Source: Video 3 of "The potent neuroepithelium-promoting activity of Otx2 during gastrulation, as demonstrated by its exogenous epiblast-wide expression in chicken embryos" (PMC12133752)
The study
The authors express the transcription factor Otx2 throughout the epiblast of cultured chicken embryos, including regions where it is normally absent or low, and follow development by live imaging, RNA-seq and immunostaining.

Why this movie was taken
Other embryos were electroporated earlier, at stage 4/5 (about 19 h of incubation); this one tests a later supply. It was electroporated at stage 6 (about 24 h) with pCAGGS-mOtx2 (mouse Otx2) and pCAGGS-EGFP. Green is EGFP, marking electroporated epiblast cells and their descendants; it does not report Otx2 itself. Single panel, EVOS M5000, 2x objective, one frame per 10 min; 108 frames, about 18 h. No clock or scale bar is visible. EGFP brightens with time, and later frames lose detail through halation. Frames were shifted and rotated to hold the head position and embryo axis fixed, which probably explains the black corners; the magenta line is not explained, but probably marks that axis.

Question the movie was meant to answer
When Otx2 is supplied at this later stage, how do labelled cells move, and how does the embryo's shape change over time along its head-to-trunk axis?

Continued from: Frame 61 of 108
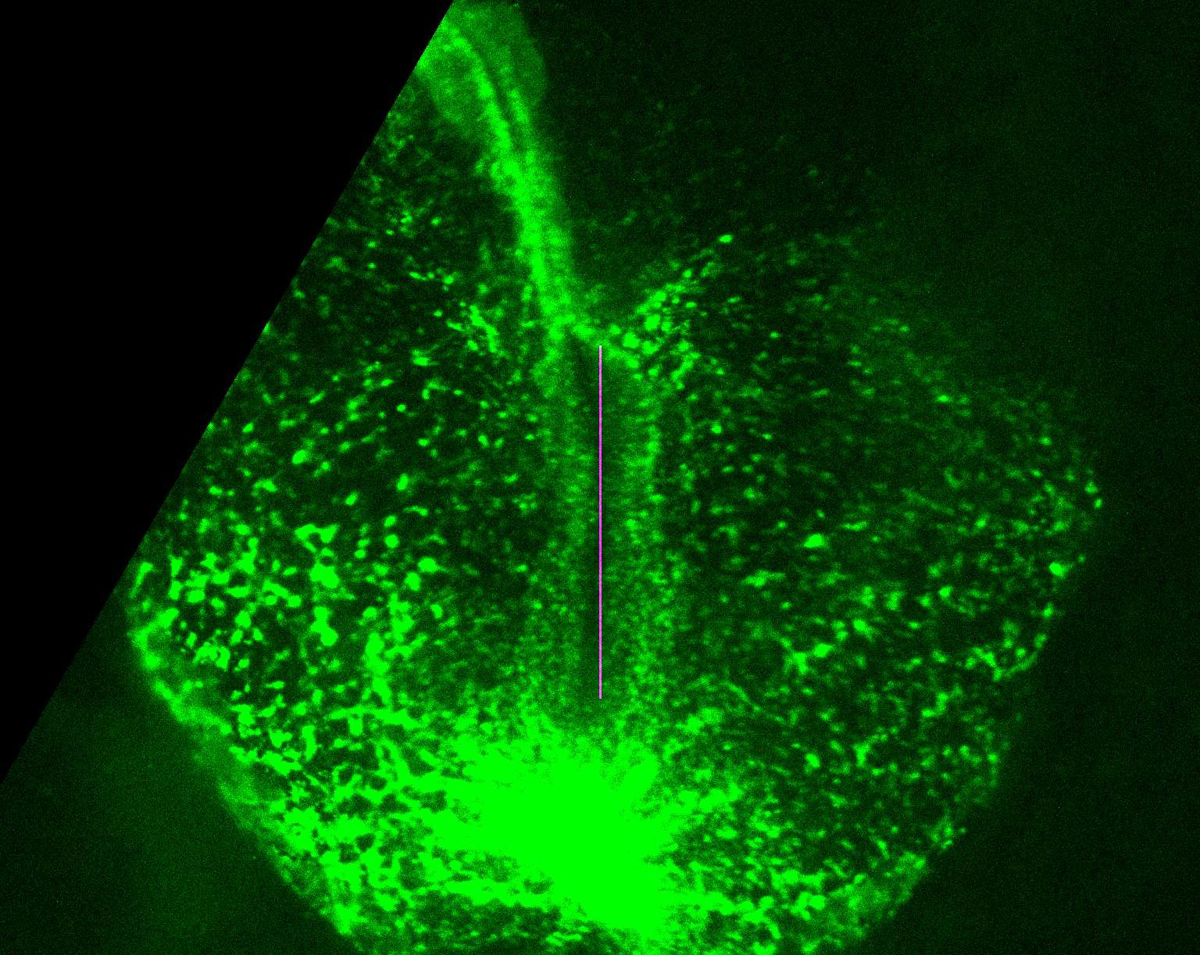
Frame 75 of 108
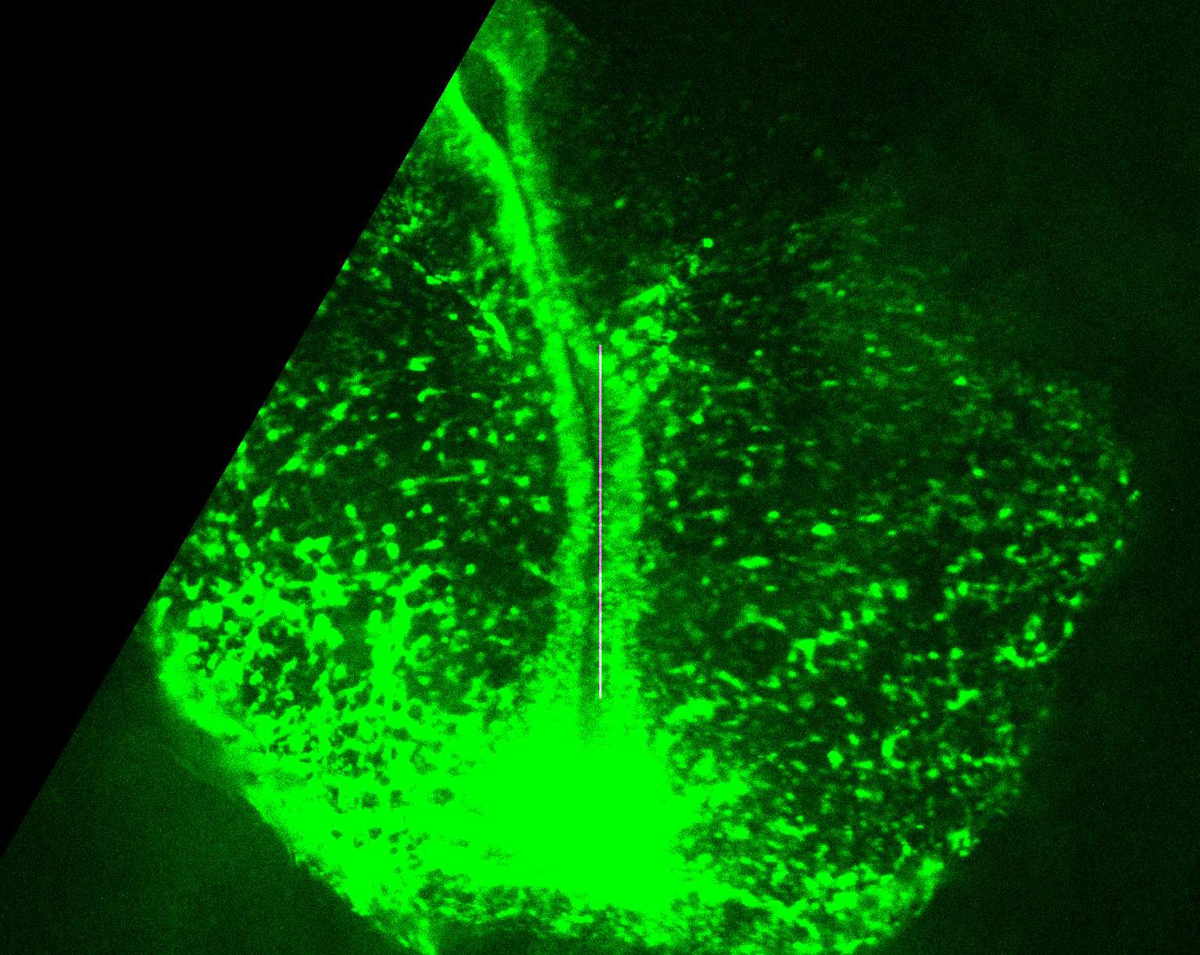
The trunk neural plate is now folding along most of its visible length. The labelled bands flanking the midline draw in steadily, closing the gap between them by about a third halfway along and by about half further tailward, and narrowing now reaches the front of the posterior patch. Diffuse labelled tissue beside the bands becomes a sharp edge next to a sparser zone, as if lateral neural plate is being gathered into rising folds. A few cells just outside become drawn out toward the midline, perhaps under tension. Late Otx2 has therefore not stopped trunk neural morphogenesis here, though a delay remains possible.

At the head, the two walls separate around a growing lens-shaped space, and a dark slit runs from it into the trunk. This is probably a brain vesicle expanding within a closed tube, but folds that had met could also be coming apart again, and this view cannot tell a lumen from an open groove.

Narrowing of the trunk is no longer matched by lengthening: neck and patch keep nearly the same separation. The rear edge of the labelled field comes into view as the posterior tissue shifts headward early in the interval, partly realignment, and nothing extends tailward. Most flank cells barely move, and opposite margins shift the same way with little net widening.

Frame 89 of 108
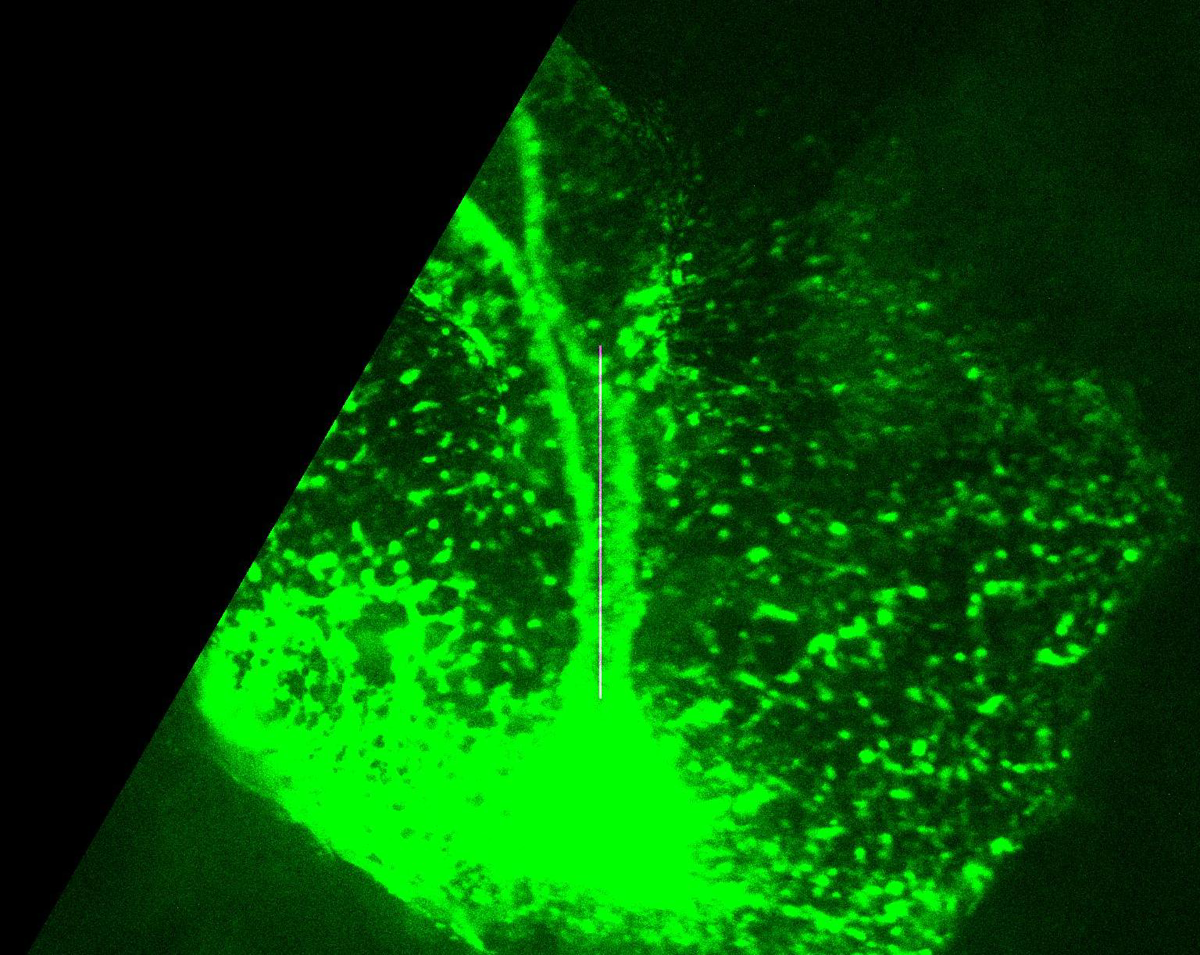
The posterior trunk neural plate is now folding in turn. The labelled bands just ahead of the posterior patch draw together, reducing their combined width there by a little over 40%, while halfway along the trunk they narrow by only about 15%. The front of the patch tapers into them, as expected if folding advances tailward. Late Otx2 has not blocked this narrowing, but a delay still cannot be judged.

At the head, the two walls diverge more widely, and their fork shifts tailward past neighbouring cells that stay nearly in place. A brain vesicle expanding would do this, but so would neural folds unzipping from a region that had been closed; the tailward march of the fork fits unzipping at least as well. The front of the brain leaves the field, so its full width is not seen. Labelled cells on both sides of the neck sharpen into creases, perhaps body folds.

The flanks change unequally: one narrows toward the axis and the other widens by a similar amount, with no clear net growth. On the narrowing side, cells that were drawn out become rounder, as if tension there has eased. The saturated patch still shows no tailward extension.

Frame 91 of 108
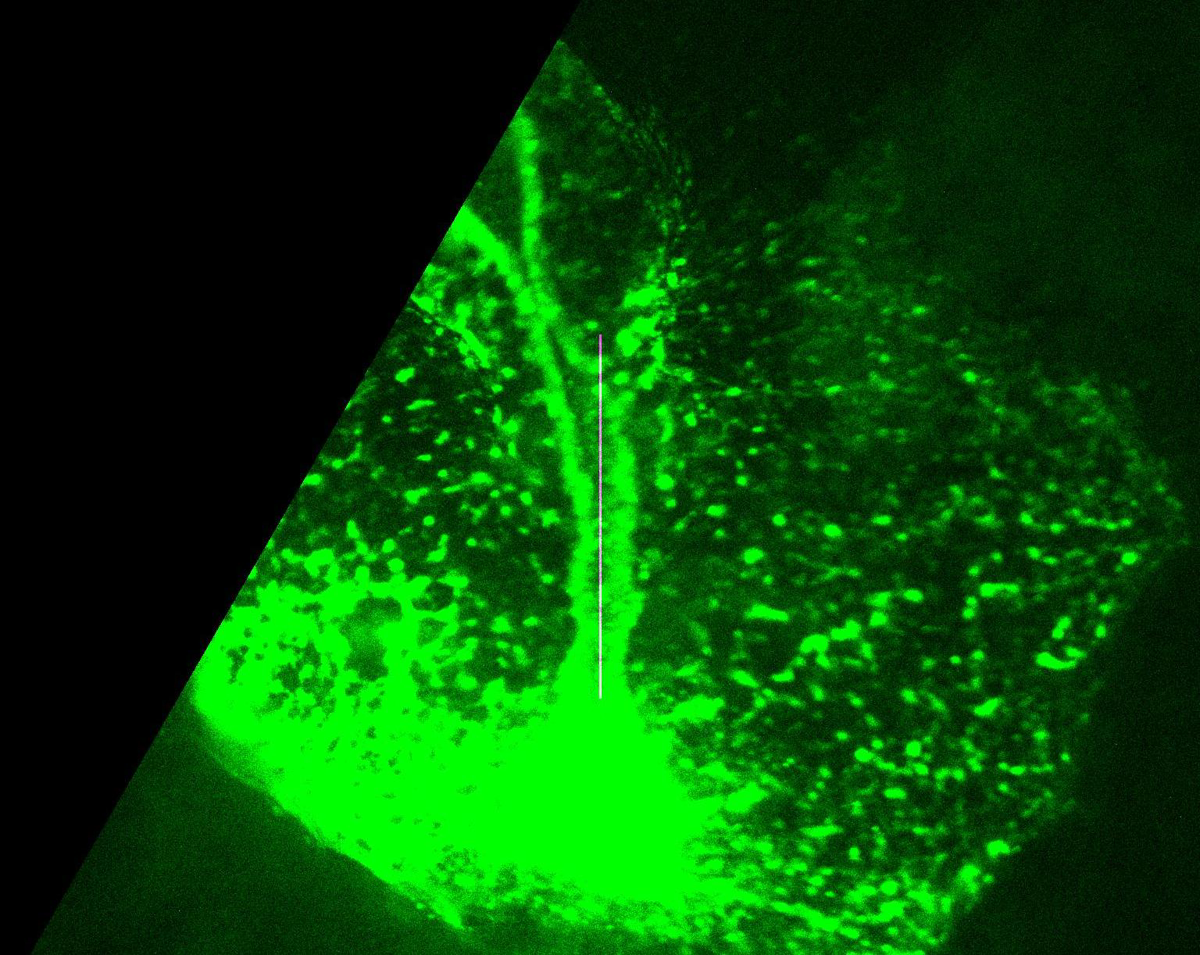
The posterior trunk neural plate is probably still folding, but these 20 min bring only a marginal change. The labelled bands draw in slightly where they enter the front of the posterior patch, mainly on one side, and their spacing halfway along holds. That agrees with the tailward-advancing narrowing described earlier, but one short interval is weak support.

The walls of the presumed brain vesicle keep their fork, and neighbouring flank cells keep their arrangement, shifting together by amounts that realignment could explain. The epithelium is therefore deforming slowly as a sheet, with no visible dispersal of individual cells.

The midline marker lengthens by about 3% at its head end, but labelled cells beside that end hardly move, so this alone does not show tissue elongation. The patch does not extend tailward, and the labelled posterior margin on the densely labelled flank even edges headward, perhaps by local retraction or realignment.

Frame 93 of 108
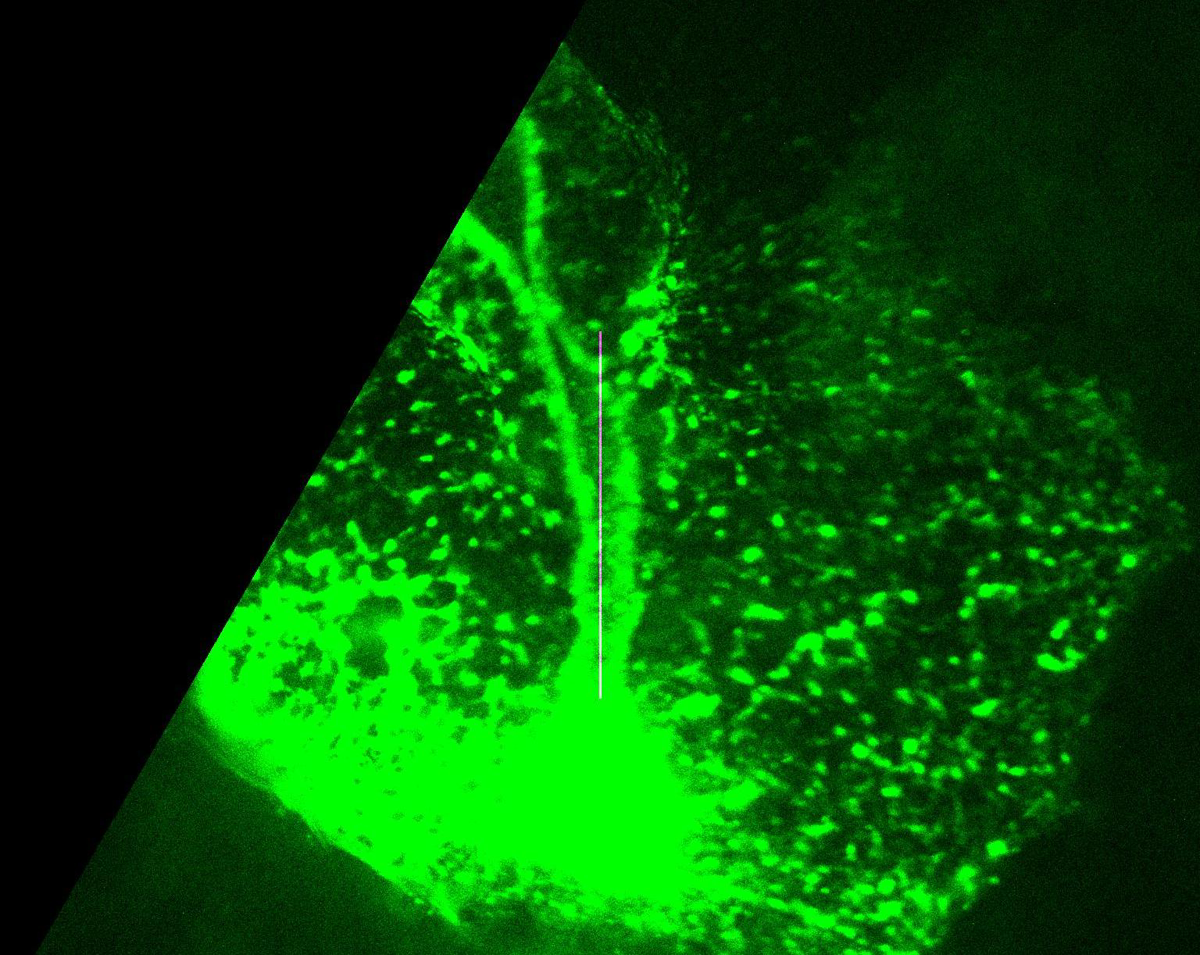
The neural folds and flanks do not change detectably over these 20 min. The presumed brain vesicle's walls keep their fork, the paired trunk bands keep their spacing and taper into the posterior patch, and flank cells keep the same neighbours. Folding has probably not stopped, since further tailward narrowing at its recent slow pace would be hard to resolve here. The preserved arrangement again fits cells held in a cohesive epithelium.

Midway through, the whole labelled field, from neck to posterior margin, jumps headward together and then returns. No tissue would flow and reverse this uniformly, so it is almost certainly an alignment error. It is also large enough that the headward retraction I suggested for the posterior margin in my last note was probably realignment. The midline marker's end also shifts back and forth, so its length cannot report elongation over such short intervals. The posterior patch shows no renewed tailward movement.

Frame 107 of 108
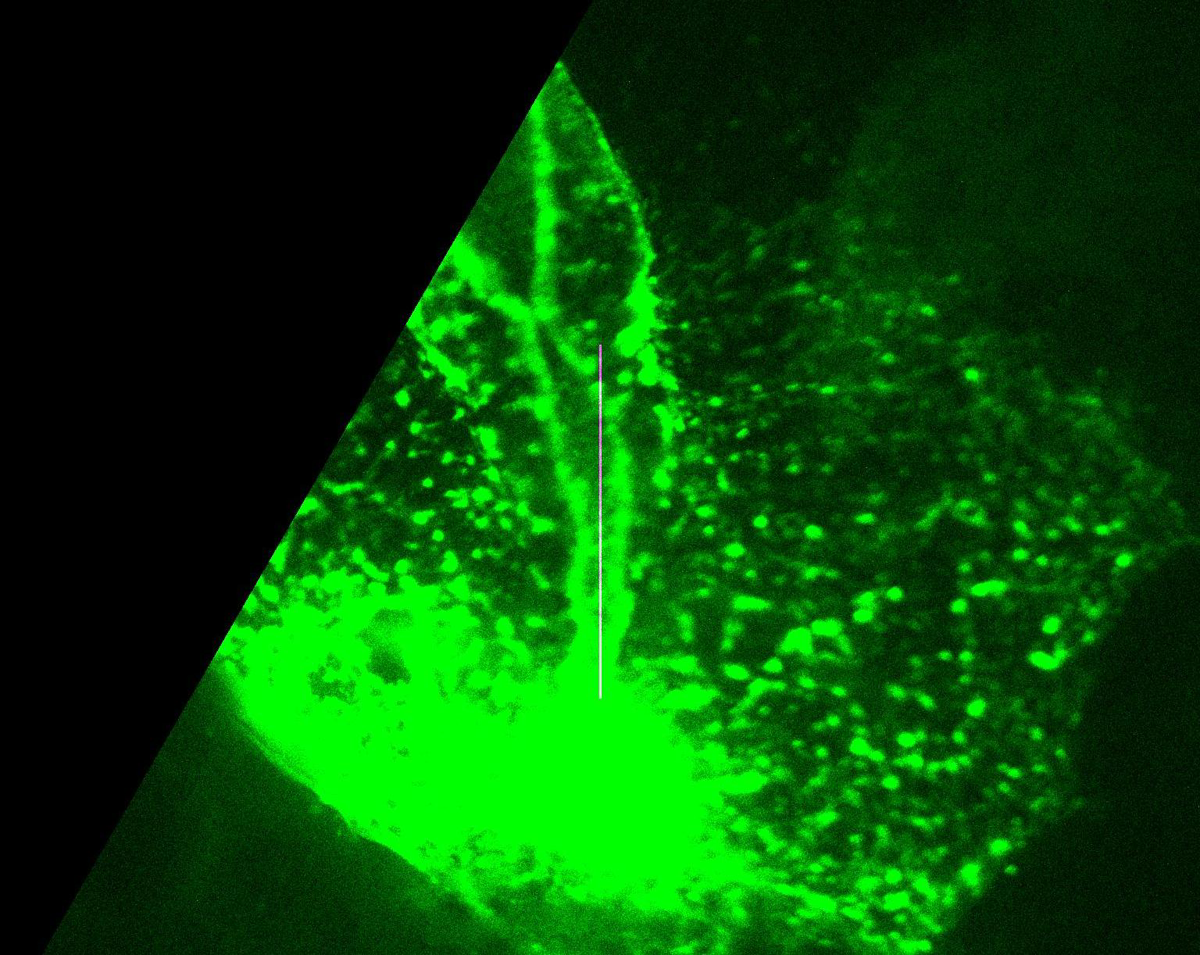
The head is now being set off more sharply from the flat blastoderm, which strengthens my earlier suggestion of body folds. One side of the head changes from a loose, bulging arc of cells into a continuous bright contour, mostly midway through the interval, then keeps drawing toward the axis. Surface ectoderm bending down and being seen edge-on would do this, though a focus change may add sharpness.

Inside, the space between the brain walls keeps widening: one wall swings outward and kinks at the fork, opening a wider angle, whether by vesicle expansion or by folds coming apart. The trunk bands now behave differently along the axis. Just ahead of the posterior patch they close by a further quarter, halfway along they hold, and toward the neck they separate slightly. Folding is thus still slowly advancing tailward while the front of the neural tissue opens or inflates.

Cells on the sparse flank shift slightly toward the axis, more so near it. The densely labelled flank's front edge moves tailward in part while its outer margin moves inward, suggesting compaction, although halation fills its gaps. The midline marker shortens by about 4%, within alignment uncertainty. Late Otx2 thus permits head and neural shaping here, but the posterior patch has still not resumed tailward movement.

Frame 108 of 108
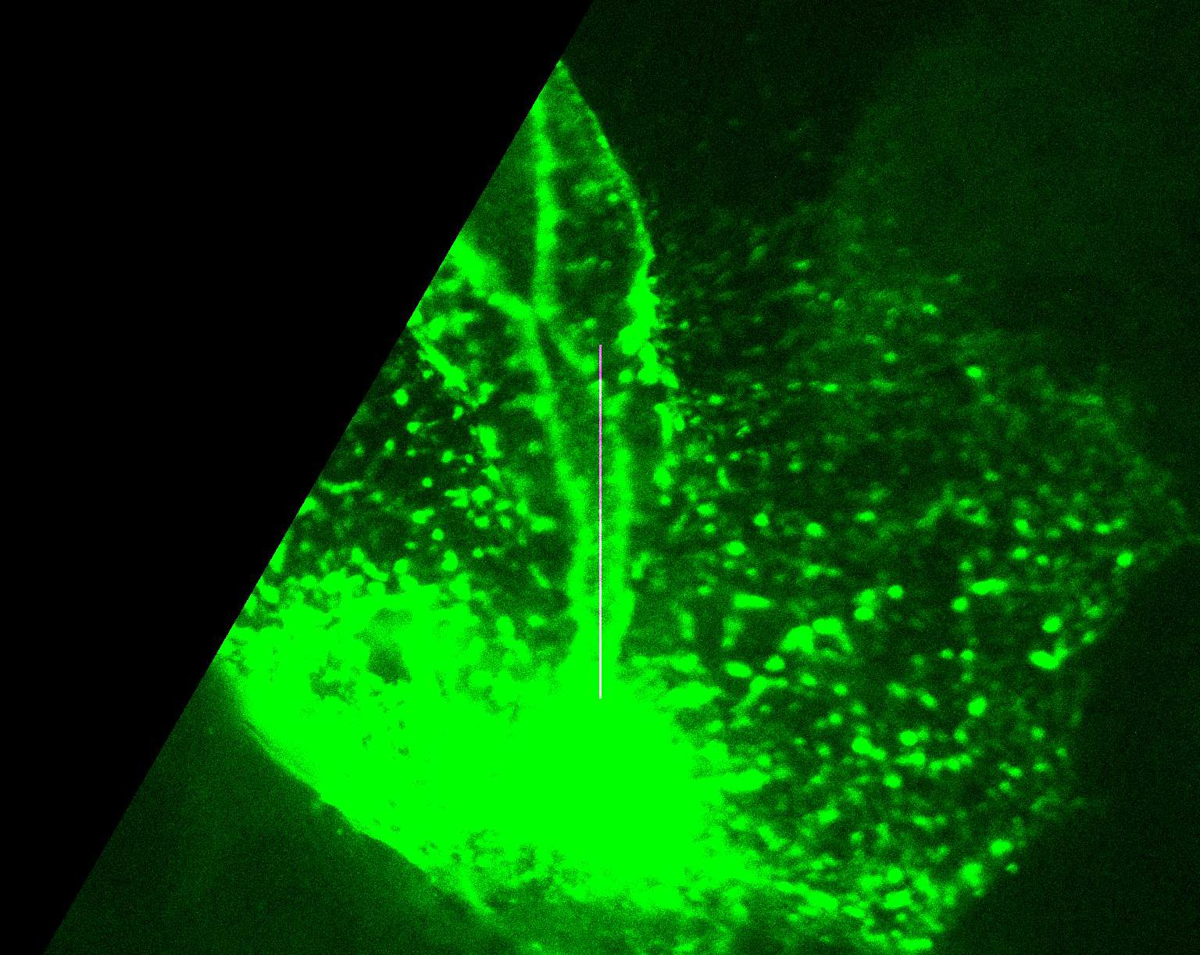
The embryo does not change shape detectably in these last 10 min. The presumed brain vesicle's walls keep their fork, the trunk bands keep their spacing, and cells on the sparse flank hold the same neighbours, sharing only a tiny shift that realignment could explain. The epithelium is therefore still cohesive, with any folding too slow to resolve here. Small gaps in the densely labelled flank fill in while its outer margin stays put. Glare or a focus change could do this, so it adds no support to the compaction I suggested last time.

Over the whole movie, cells supplied with Otx2 at stage 6 moved mainly as a sheet. Those beside the trunk midline converged from about frame 19, and the neural tissue narrowed and folded from head to tail, so the late supply did not block these processes in this embryo. Lengthening behaved differently: posterior midline cells moved tailward early, slowed, and stopped by about 6-7 h, and the trunk then narrowed without extending. Assigning that stall to Otx2 needs several embryos matched for stage with EGFP-only controls, and an unsaturated posterior end.

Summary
In the stage 6 chick, the epiblast narrows and lengthens by convergent extension, then folds from head to tail into a neural tube while the node regresses. Here, posterior epiblast expressed EGFP by about 2 h 20 min (frame 15), and more anterior labelled cells became visible over the next 3 h. Between 3 h and 5 h 20 min (frames 19–33), cells beside the anterior trunk plate closed on the midline by about 30%, anterior cells travelled headward and posterior midline cells tailward, so the trunk lengthened by roughly a quarter. Meanwhile the area pellucida widened as a stretching sheet, the head fold became a projecting head, and ridges, probably neural folds, drew together behind it (5 h 20 min to 10 h). Narrowing spread backward: along the mid-trunk by 12 h 20 min and just ahead of the posterior patch by 14 h 40 min. Tailward movement slowed and stopped by about 6–7 h; lengthening then faded and had ended by about 10 h. From 12 h 20 min the anterior walls separated, and by 17 h 40 min the head margin had sharpened, perhaps into a body fold. Flank cells mostly kept their neighbours.

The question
Labelled flank cells move with a cohesive sheet, outward at first and later headward, much of the later shift being shared by the posterior tissue. Cells beside the trunk midline converge early (frames 19–61), in a gradient from head to tail, and folding then follows tailward (frames 61–89). Along the axis, the trunk lengthens by about a quarter in frames 19–33, an eighth in frames 33–47, under a tenth in frames 47–61 and almost nothing afterwards. The distance from head tip to patch grows by only about a seventh before the head leaves the field.

The study's EGFP-only control, one embryo electroporated earlier, at stage 4/5, behaves differently. Its posterior midline cells stream tailward without slowing over more than 5 h (its frames 8–42), and its trunk stretches by about 15% per hour throughout. The present embryo begins near that rate, about 12% per hour, then falls away. The embryo given Otx2 at stage 4/5 also starts near the control rate and slows. Late Otx2 therefore spares convergence and folding here, and posterior extension fades as expected if Otx2 limits it. Because the embryos were not matched for stage and only one of each is shown, the cause is probable rather than proven.

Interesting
First, narrowing and lengthening come apart: the trunk plate keeps closing after frame 61 without extending. Otx2 might keep posterior cells from feeding the growing axis while leaving folding intact. Alternatively, high membrane tension alone can stall elongation in chick culture (PMC10241863), though it also hinders convergence and closure, which proceeded here. The stall is clear, its cause uncertain. Photoconverting patch cells at lower exposure, beside stage-matched EGFP-only embryos, would test this.

Second, after frame 61 the axis shifts relative to the disc: the densely labelled flank narrows by roughly a sixth while the sparse flank widens by a little less. Heavier Otx2 expression might stiffen or contract one side, but culture tension or alignment could also do this. The asymmetry is fairly clear, its cause very uncertain. One-sided electroporation, with EGFP-only controls and laser cuts to compare tension, would help.

Third, the brain walls part after the folds had apparently met, and their fork moves tailward (frames 61–89). This could be a vesicle inflating inside a closed tube or the dorsal folds unzipping. In the study's higher-magnification movie of an embryo given Otx2 at stage 4/5, the midbrain–hindbrain walls part in a similar way and the authors describe unzippering of a once-closed region, but this movie cannot show whether the roof is open. Confidence is low. Sections through the fork, with a membrane marker, would settle it.

